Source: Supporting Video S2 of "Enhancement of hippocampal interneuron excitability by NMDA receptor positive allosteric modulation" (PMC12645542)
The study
The authors test what EU1622-240, a positive allosteric modulator of NMDA receptors (glutamate-gated, calcium-permeable channels), does to hippocampal neurons, using recordings in mouse brain slices and calcium imaging in cultured rat neurons.

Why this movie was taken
It belongs to the calcium imaging part. A dissociated rat hippocampal neuron in culture expresses the calcium sensor GCaMP6s (grey, brighter when calcium rises). The bath is Mg2+-free and contains TTX, which blocks action potentials, leaving spontaneous vesicle release. The same dendrites are imaged by spinning disc confocal in a single plane (60x objective, 32°C). Printed labels name the drugs; the first frame has none and the last reads "+EU1622-240 +APV/MK-801". APV and MK-801 are NMDA receptor blockers. The unlabelled start is probably the pre-drug baseline, and EU1622-240 is probably at 3 µM, but neither is stated for this file. Single panel; no clock or scale bar in the frames shown. The paper gives both 15 Hz and 7 Hz as frame rate; playback speed is unknown.

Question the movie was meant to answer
How do spontaneous calcium signals in the dendrites and spines compare between the drug conditions, and do they depend on NMDA receptors?

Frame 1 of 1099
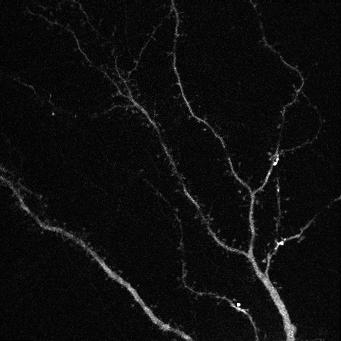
These are the dendrites of a cultured hippocampal neuron, probably an excitatory one, since small spines stud most branches; each spine usually carries one excitatory synapse. Axon terminals contacting the spines, unlabelled here, release glutamate onto AMPA and NMDA receptors. Normally Mg2+ plugs the NMDA pore at rest and depolarization must expel it. With Mg2+ removed, glutamate alone can open the channel, and with TTX silencing action potentials, the remaining drive is mostly single vesicles fusing at random. Each should admit a small pulse of calcium into one spine, whose narrow neck limits spread to the shaft. A positive modulator should enlarge or prolong that entry; APV and MK-801 should abolish whatever part NMDA receptors carry.

The neuron is at rest over most of its arbor, in what is probably baseline: GCaMP6s is dim and even along shafts and most spines, the thick trunks looking brighter because they hold more sensor in the focal plane. Three short stretches are far brighter, each a spine-sized spot or cluster with adjoining shaft: one on the right limb above the fork, one on the thin side branch that leaves the trunk below it, and one on a thin neighbouring dendrite. These are probably separate synaptic calcium events, since a dendritic spike would light whole branches, but only fading in later frames can exclude permanently bright structures.

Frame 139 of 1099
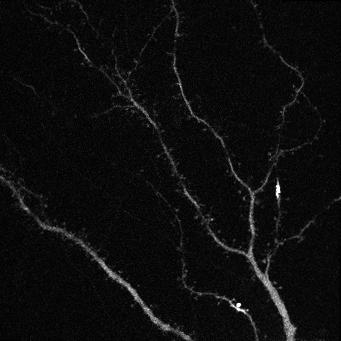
Separate patches of this neuron's dendrites are taking in calcium at different times, as expected if vesicles fuse independently at scattered synapses. Two of the first three bright stretches have returned to rest, so they were transients. The third, on the thin neighbouring dendrite, dims nearly to baseline and then lights again, so it too is active rather than permanently bright. That site probably has a terminal, or a cluster of them, with unusually frequent release.

The thin side branch also fires repeatedly: it brightens, falls silent, and is now bright again along a short stretch of shaft. In between, one isolated spine lit without its shaft, the compartmentalised signal a single synapse should give, while a stretch of the thick dendrite flared and faded. Such shaft-wide events may reflect leakage from spines, several synapses, or calcium release from internal stores; the frames cannot separate these. Neighbouring branches stay dim, which argues against dendrite-wide spikes. No drug label has appeared, so this is probably still baseline.

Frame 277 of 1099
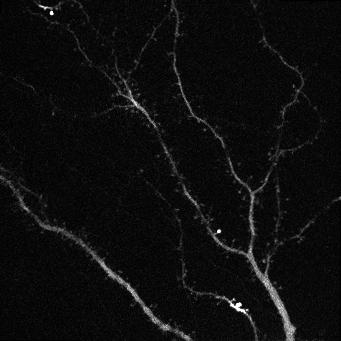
Single synapses keep delivering calcium to this neuron at scattered places and moments, with no drug label yet. One spine on the lower part of the long middle dendrite, which leaves the trunk below the fork's stem, is now saturated beside a shaft that stays near rest, so its narrow neck and the pumps in its head probably hold the calcium locally. Elsewhere the signal fills the shaft too, as in a far twig of the middle dendrite's tuft now. A small shaft volume probably dilutes leaked calcium less in such twigs, but the thicker shaft at the base of the tuft has also just flared and is still fading, so several synapses, voltage-gated channels or internal stores could contribute.

The busy site on the thin neighbouring dendrite shows both patterns. Its shaft cleared while one spine head stayed bright, then the whole site fell almost to rest, and it has since relit with several spines bright. While it was quiet, a separate spine cluster farther along the same dendrite flared and faded. The repeatedly active side branch also lit once more over a longer stretch and recovered. Such independence within one dendrite fits random vesicle release, with release rates probably differing between terminals.

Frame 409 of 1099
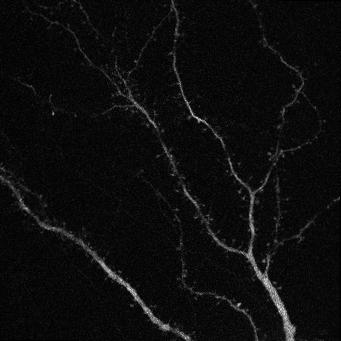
The neuron is caught in a quiet moment between synaptic events, and its resting fluorescence is no higher than at the start, so calcium from each event is being cleared rather than building up. Pumps and exchangers in spine and shaft membranes, with uptake into stores, probably do this; GCaMP6s itself decays slowly, so true calcium likely falls faster than the signal.

The saturated spine on the middle dendrite and the distal twig have both emptied. The busy site on the thin dendrite lit and recovered twice more, and one spine head there stays slightly bright, from residual calcium or simply more sensor in a large head. The outer arm of the side branch, dim until now, flared once along its shaft, and one short stretch of the fork's left limb flared twice. Single spines lit briefly near the side branch's base and along the middle dendrite, several of them new sites.

Now little more than a bend in the left limb is modestly raised, along its shaft, perhaps a weak or fading event. With no drug label yet, this sparse, local activity is still probably baseline.

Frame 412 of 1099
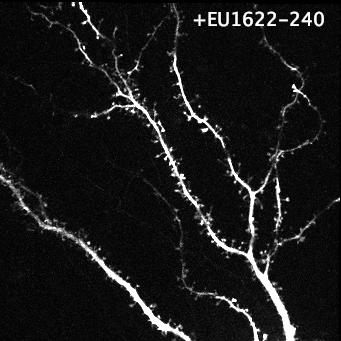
With EU1622-240 present, the neuron now carries raised calcium through most of its dendrites and in dozens of spines at once, where baseline showed only scattered single sites. The label arrives with an abrupt cut in the recording, so the speed of drug onset cannot be read, but its arrival supports the unlabelled stretch being baseline.

The modulator probably makes NMDA receptors open more readily or longer to each vesicle, and perhaps to ambient glutamate, so neighbouring inputs overlap and fill the shaft. TTX spares voltage-gated calcium channels, so the added depolarization could recruit these too, and stores may contribute.

The rise is uneven: the trunks and the left-hand dendrite saturate, the middle dendrite gains about fivefold with its spines, and the distal part of the thin neighbouring dendrite only about twofold. The dark areas between dendrites barely change, which together with this unevenness argues against a display change alone, although saturation hides the true amplitude. Whether this is sustained or one large event needs later frames, and NMDA receptor dependence needs the blockers.

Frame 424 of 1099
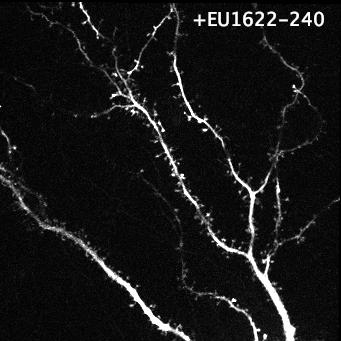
The neuron is clearing part of the widespread calcium load while new local entries start on top of it, so at least some of the elevation was a falling event and not a fixed plateau. Spines along the middle dendrite, the distal loop of the right limb and several thin branches fade together, whereas the thick trunks stay near saturation. Thin processes have more membrane, and so more pumps, per unit volume, which probably lets them empty sooner, though saturation may hide a decline in the trunks.

Meanwhile, the slender twig that runs between the middle dendrite's tuft and the far left limb lights along its upper shaft with its spines, a few spines at its base stay bright, and a previously dark thin dendrite beside the left-hand trunk switches on. Independent onsets during a general decline fit continued vesicle release onto separate synapses, probably with NMDA receptor currents enlarged by the modulator.

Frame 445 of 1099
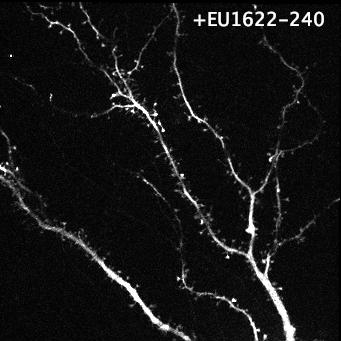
The neuron keeps clearing the large shared calcium load, so single synaptic events stand out again. The left limb and the middle dendrite dim gradually along their length, and the slender twig that had just lit falls back with its spines. This smooth decline supports one large event now decaying, with pumps and slow GCaMP6s unbinding both shaping its rate; the thickest trunks still lag near saturation.

New entries start at separate sites. On the stem below the fork, one spine brightens and stays intense with a short stretch of shaft, while the limbs above it fade. The far tip of the thin neighbouring dendrite, which had dimmed since the drug label appeared, lights over several frames and the signal then extends back along its shaft; a lone spine near its bend flares at almost the same moment, and a second one soon after, with dim shaft between. A spine cluster on the right limb and a distal twig of the middle dendrite's tuft follow their own timing. Such scattered onsets point to individual vesicles, probably amplified by the modulator; the persistence at the stem spine could be prolonged NMDA receptor opening or repeated release.

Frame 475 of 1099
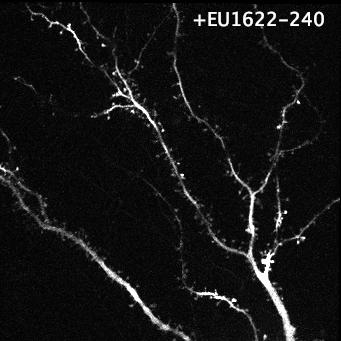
The neuron has cleared much of its shared calcium load, and a strong local burst now refills part of it. The left limb dims along its length, and the upper part of the trunk briefly drops out of saturation while its lower part stays saturated, which supports slow clearance as the reason for its earlier brightness. The stem spine holds its signal throughout.

At the base of the side branch, a spine cluster that had gone quiet suddenly saturates with its shaft, and the adjoining trunk brightens again, while the left limb stays dim. A whole stretch of shaft and many spines light within two frames, which suggests a regenerative local event, probably NMDA receptor current recruiting neighbouring receptors or voltage-gated calcium channels, which TTX spares; clustered release or stores are alternatives. Farther out on the same branch, another spine cluster had already been building for about ten frames.

The thin neighbouring dendrite behaves differently: one spine relights, then calcium fills the shaft beside it and extends toward the bend over successive frames. That slower spread fits diffusion, staggered synapses or store release. Baseline shafts also lit, so enhancement by the modulator remains an inference.

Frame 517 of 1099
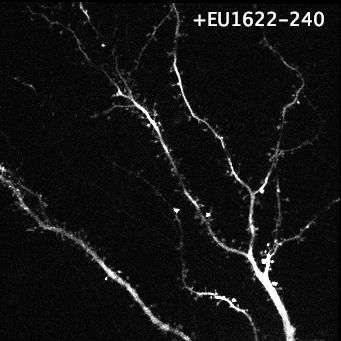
The neuron is now running mostly local calcium events, each on its own clock, and together they raise its total calcium again rather than letting the load drain steadily. In the distal tuft of the middle dendrite, several branches fade. At the side-branch base, shaft and spine heads stay saturated for the whole interval, the adjoining trunk refills to saturation, and the signal climbs into both arms of the branch over some ten to fifteen frames before those arms dim. Such a long hold fits continued entry, through prolonged NMDA receptor opening or repeated release, better than a single brief pulse.

Meanwhile, a spine at the base of the fork's right limb lights and stays bright for most of the interval, and single spines saturate on the middle dendrite and on the far part of the thin dendrite. The middle dendrite's shaft had begun to brighten nearby before its spine lit, so leakage from that spine is an unlikely cause.

The left limb brightens around a spine cluster and farther along, then more distally as the cluster fades. This outward sequence probably reflects staggered inputs, a local regenerative response or store release; simple diffusion seems less likely over that length. The frames do not separate these.

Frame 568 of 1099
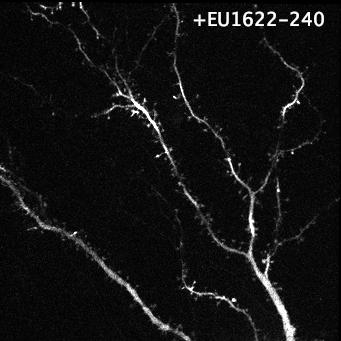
The neuron is still handling calcium synapse by synapse under the modulator, and its thickest trunk starts to empty: the part nearest the side branch drops out of saturation, though the lower trunk has not, and the side-branch burst fades to a few dim heads. The lone bright spines on the middle and thin dendrites also clear, so they were transients.

Near the middle dendrite's base, a spine lights together with the adjacent shaft. The shaft recovers first while the head stays bright, which suggests slower clearance or longer entry in the head. At the base of its distal tuft, several neighbouring spines and their shaft brighten together and stay raised, probably overlapping inputs or a local regenerative response. On the loop of the right limb, a spine brightens before the shaft around it fills, an order compatible with leakage from the head, though the long lit stretch probably needs further inputs, voltage-gated channels or stores.

Far twigs also switch on as the trunk empties, so these signals are not simply passed outward from it. NMDA receptor dependence remains untested.

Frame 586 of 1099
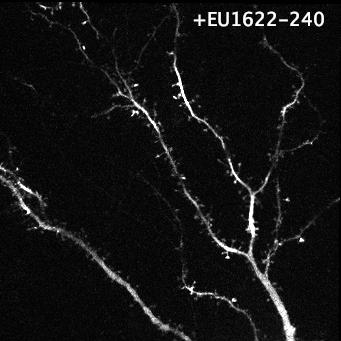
The neuron is taking in calcium both at single synapses and along longer dendritic stretches. Far along the left limb, shaft and spines brighten together within about two frames, and the signal then creeps both toward the fork and outward over successive frames. On the stem, it starts beside the spine that stayed bright so long earlier and advances toward the fork over about ten frames. Near the middle dendrite's base, a spine and its shaft light almost together and the brightness also extends outward. These gradual edges, moving out from one starting point, fit diffusion with added local entry, through overlapping inputs, voltage-gated channels or stores. The thin dendrite beside the left-hand trunk rises over much the same period, but dimmer stretches between these sites argue against one spreading spike.

Meanwhile, one spine on each arm of the side branch and at least two in the middle dendrite's tuft light beside dim shafts, so single inputs can still stay compartmentalised under the modulator; spine neck and synaptic strength probably help decide which escape. The tuft base and the right-limb loop are emptying, so their long shaft signals were transient.

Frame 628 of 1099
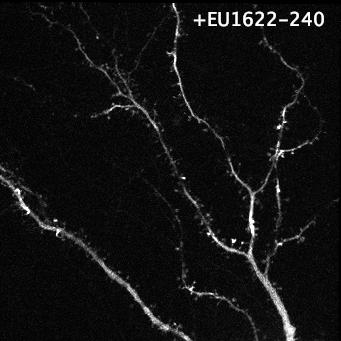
The neuron is clearing the long dendritic signals of the last interval while local entry shifts to other sites, and its thickest trunk at last falls out of saturation along its whole length. On the left limb, the stretch nearest the fork first flares with its spines and the far end lights too, then the limb dims smoothly, its distal part last; the thin dendrite beside the left-hand trunk also dims. Steady pumping after entry stops would produce this, so those long signals were transient.

The right limb takes over in steps: a short stretch above its side-loop junction brightens first and stays lit, a spine farther out follows, then a cluster at the junction saturates and the shaft between fills. The loop lights farther out before its shaft brightens back to the junction, so two active zones meet there. Summed synaptic entry plus diffusion fits this, though voltage-gated channels or stores could help.

Near the middle dendrite's base, new spines light beside an already fading shaft, and farther out one spine that had dimmed relights alone, as repeated release onto the same synapse would give.

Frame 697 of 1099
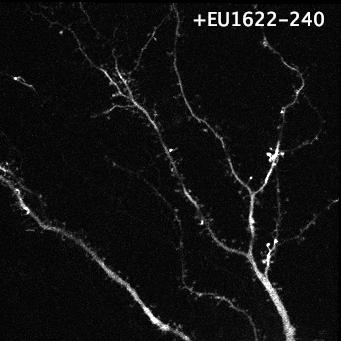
The neuron passes its quietest spell since the modulator arrived, and two dendritic segments then build from single-spine signals into shared bursts. On the right limb, the junction had dimmed when one spine lit; its neighbours then saturated, and only afterwards did the shaft fill toward the fork. The side-branch base, which burst earlier, resembles this with one difference: a patch of trunk beside the branch root brightens a few frames before the first spine, the shaft between them follows, then more spines saturate, including a long-necked one. Calcium leaking through the first neck would not easily saturate other heads, so these spines probably have their own entry, through clustered release, glutamate spilling onto NMDA receptors sensitised by the modulator, or local depolarization. The trunk patch may reflect an unseen input or store release, and could help prime the branch.

Elsewhere, calcium stays local and brief. Spine clusters on the slender twig and the far thin dendrite light with their shafts and largely fade. Near the middle dendrite's base, one spine dims, relights and dims again beside an unlit shaft, which fits repeated release at one synapse.

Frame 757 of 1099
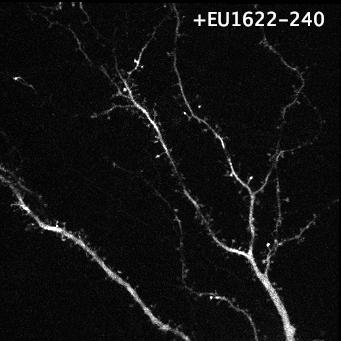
The neuron carries calcium slowly along its trunk while the side-branch burst fills and clears. At the side-branch base, most spines and their shaft saturate; the trunk patch at the branch root, already raised, then saturates over a longer stretch. From there the bright zone moves up the trunk and into the base of the middle dendrite, filling its shaft from the trunk outward over some tens of frames, while the branch and then its root clear behind it. Such a slow moving zone fits store release or diffusion with added local entry better than an electrical signal, which would light the whole length almost at once; the frames cannot settle it. The long-necked spine stays bright after its shaft has emptied, as slow exchange through its neck or repeated release would give. On the right limb too, the shaft dims before its last spine heads.

Other dendrites fire on their own schedules. A lone spine near the middle dendrite's base lights and fades before the filling reaches its stretch of shaft, so it did not trigger it. Spines at the tuft base light well before a long shaft signal there, and the left-hand trunk's bend brightens locally, then along a longer stretch. The modulator probably enlarges the synaptic entry beneath these events, though stores or voltage-gated channels may extend the shaft signals.

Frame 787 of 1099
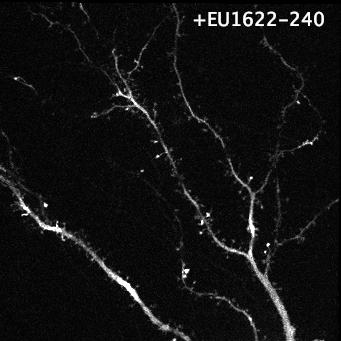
The neuron shows calcium confined to spines alongside shaft-wide signals on its thick dendrites, while the last long signals clear. Near the middle dendrite's base, one spine lights, then one across the shaft, then a third, yet the shaft between them stays dim. Their staggered onsets and common lack of shaft filling fit separate vesicles opening receptors behind narrow necks, so neighbouring active spines need not merge into a burst, even with the modulator.

On the thin dendrite, the signal beyond the bend first extends along the shaft, then fades as a spine cluster on the other side of the bend saturates. The dim shaft between makes direct spread unlikely.

The left-hand trunk instead saturates across its full width over a short stretch, with no spine clearly lighting there first, and within about ten frames one edge of that stretch has advanced along the trunk toward its thinner end. So much calcium in a large volume, spreading with a sharp edge, probably needs voltage-gated channels or store release, though spines outside the focal plane could have triggered it. The stem below the fork also brightens from one short stretch and lengthens toward the fork.

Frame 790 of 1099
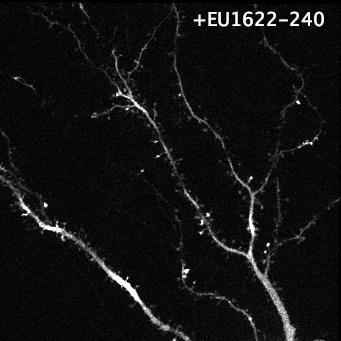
The neuron barely changes its overall calcium pattern over these three frames, but the lit stretch of the left-hand trunk keeps lengthening: its advancing edge moves a little farther toward the thinner end, while the other end stays put. Continued movement over a few tenths of a second at the stated acquisition rates is slow for an electrical signal and fits diffusion with local entry or store release; saturation hides what happens behind the edge. The three staggered spines near the middle dendrite's base stay bright around a dim shaft, and the spine cluster on the thin dendrite also holds. GCaMP6s typically decays more slowly than this, so their persistence does not show that calcium is still entering.

Two single spines brighten beside unchanged shafts, one far out on the left limb and, more strongly, one on the loop of the right limb that had just begun to light. Each fits vesicles opening receptors in one head, with the neck limiting escape.

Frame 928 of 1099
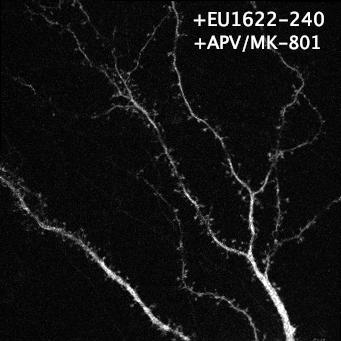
With NMDA receptors blocked, the neuron no longer produces visible synaptic calcium events. The saturated spines, the thin-dendrite cluster and the lit stretch of the left-hand trunk are gone from the first labelled frame, and no transient follows. The blocker label comes with another cut, so the speed of block cannot be read.

APV competes with glutamate for its binding site, while MK-801 plugs open channels. Vesicles probably still fuse and open AMPA receptors, but any calcium entry this drives is too small to see. In other cultured rat hippocampal neurons, APV alone removed about 94% of spontaneous spine events (PMC6541874). The long shaft signals vanish too, so voltage-gated channels and stores probably only extended entry that NMDA receptors began, even on the trunk where no triggering spine was visible.

Spines and shafts remain in view, so neither sensor loss nor a lost focal plane explains the silence. Trunks and most thin branches alike are about one and a half times as bright as in baseline, and they dim together by nearly a tenth over this stretch. That could be a raised resting level being cleared, or brighter illumination with bleaching; it has none of the local timing of synaptic events. Without washout, rundown cannot be fully excluded.

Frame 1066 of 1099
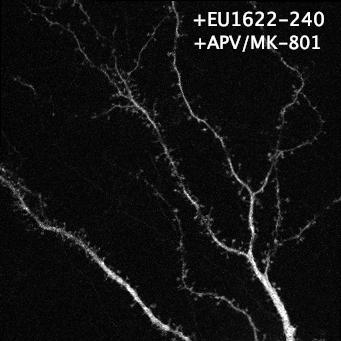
The neuron stays silent while NMDA receptors are blocked: no spine or shaft rises beyond flicker at any point in this stretch. A baseline stretch of similar length held more than a dozen events, so a chance lull is unlikely. The busy site on the thin dendrite and the side-branch base, which fired repeatedly before, both remain dim with their spines in view.

The EU1622-240 label is still present, so the modulator probably causes no calcium events of its own without working NMDA receptors, as expected if it only enhances channels that glutamate opens. MK-801 trapped in the pores, with APV keeping glutamate off, would make the block this stable.

The extra resting brightness persists over nearly all of the arbor, now sinking by only a few percent toward a level about 40% above baseline. A synaptic load would have drained further by now and would differ between branches. A similar factor in trunks and thin branches instead suggests more light or sensor signal, or a genuinely raised resting level; the movie cannot tell them apart.

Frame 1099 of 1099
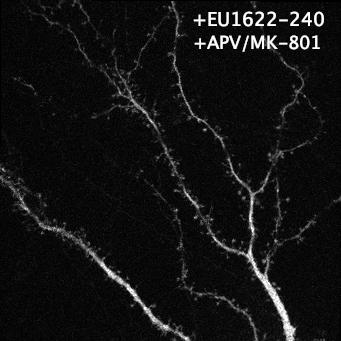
The neuron ends the recording silent, with no spine or shaft rising beyond frame-to-frame flicker and nearly all of the arbor resting at an almost level brightness above its baseline. Small differences along the thin dendrite come and go without the slow decay GCaMP6s shows after real calcium entry.

The lasting silence also bears on the baseline. The scattered single-spine events seen before the modulator should have persisted here if another route carried them, so they too were probably NMDA receptor entry, made possible by removing Mg2+. The modulator would then have enlarged an existing synaptic signal, sometimes enough to recruit shaft-wide calcium through voltage-gated channels or stores, and would not have opened a new pathway.

This remains one neuron with drugs added in sequence. Saturation prevents measuring the enhancement of single events, the cuts hide drug onset, and without washout or a blocker trial before the modulator, rundown and the baseline's NMDA receptor dependence are not directly tested.

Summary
The dendrites of this hippocampal neuron take in calcium at individual synapses. With action potentials blocked and Mg2+ absent, randomly released vesicles can open NMDA receptors in single spines; narrow necks, pumps and exchangers then limit spread. During the unlabelled, probable baseline stretch (frames 1–409), single spines and short stretches of shaft lit at scattered sites and recovered while most of the arbor stayed dim.

After a cut at frames 409–411, the EU1622-240 label accompanied high calcium in most dendrites and dozens of spines. The thin branches drained first, but the fall was not steady: from frame 471 a burst at the side-branch base refilled the trunk, which left saturation along its whole length only around frame 627. Through frame 790, compartmentalised spine signals coexisted with clustered bursts and long shaft signals, some of which crept along the dendrite over tens of frames, probably because enlarged NMDA receptor entry recruited voltage-gated channels or stores.

From the first APV/MK-801 frame (790–791, another cut), visible events stopped, and none returned by frame 1099. Times are frame numbers because cuts and uncertain frame rates prevent reliable conversion to seconds.

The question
The movie answers most of it. Bright local events number about 46 in the 409 baseline frames, about 290 in the 380 frames under EU1622-240, and none in the 309 frames under the blockers: roughly 11, 76 and 0 per 100 frames. The counts are approximate, since long events merge and split, but the rise is five- to sevenfold over a range of thresholds, and the dendrite area lit at any moment grows more. In the companion movie of another neuron (Supporting Video S1), the same count rises about two and a half to sixfold, depending on threshold, and the typical event covers a larger area, eight minutes into the drug. Some events remain confined to single spines (frame 787). The silence under blockers, with spines still in view, strongly suggests that events under the modulator require NMDA receptors, including shaft signals that other channels may extend.

Baseline dependence is only inferred here, because blockers were never applied without the modulator; in other cultured rat hippocampal neurons APV removes nearly all such spontaneous spine events (PMC6541874). Saturation hides amplitude, and cuts hide drug onset. One neuron, without vehicle control or washout, cannot exclude drift or rundown.

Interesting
1. Spines sometimes light one after another before their shared shaft fills, as on the right limb by frame 697. At the side-branch base, a trunk patch lit a few frames before the first spine. The modulator may let one synapse help engage its neighbours. The order is clear, the cause uncertain. Uncage glutamate on one spine with and without modulator, then block voltage-gated channels or store release.

2. Some shaft signals move as slow fronts: along the stem (frames 567–581), from the side-branch root up the trunk and into the middle dendrite (about 713–757), and along the left-hand trunk (777–789). The movement is clear; store release is a guess. In similar cultures with normal Mg2+, blocking calcium-induced store release suppressed spontaneous NMDA receptor-driven signals (PMC4534843), whereas blocking stores together with AMPA and L-type channels left spine amplitudes unchanged in another study (PMC6541874). Repeat with ryanodine and with channel blockers.

3. Three neighbouring spines near the middle dendrite's base light at different times around a dim shaft (frame 787). Neck resistance or synaptic strength may decide whether calcium stays local. Confinement is clear, its cause a guess. Combine super-resolution neck measurements with single-spine uncaging.

4. Nearly all of the arbor rests about 1.4 times brighter under blockers than in baseline, after an early decline of roughly a tenth. So similar a factor across branches makes brighter illumination more likely than refocusing; a raised resting calcium level is possible. A ratiometric sensor or a co-expressed calcium-insensitive marker would distinguish them.

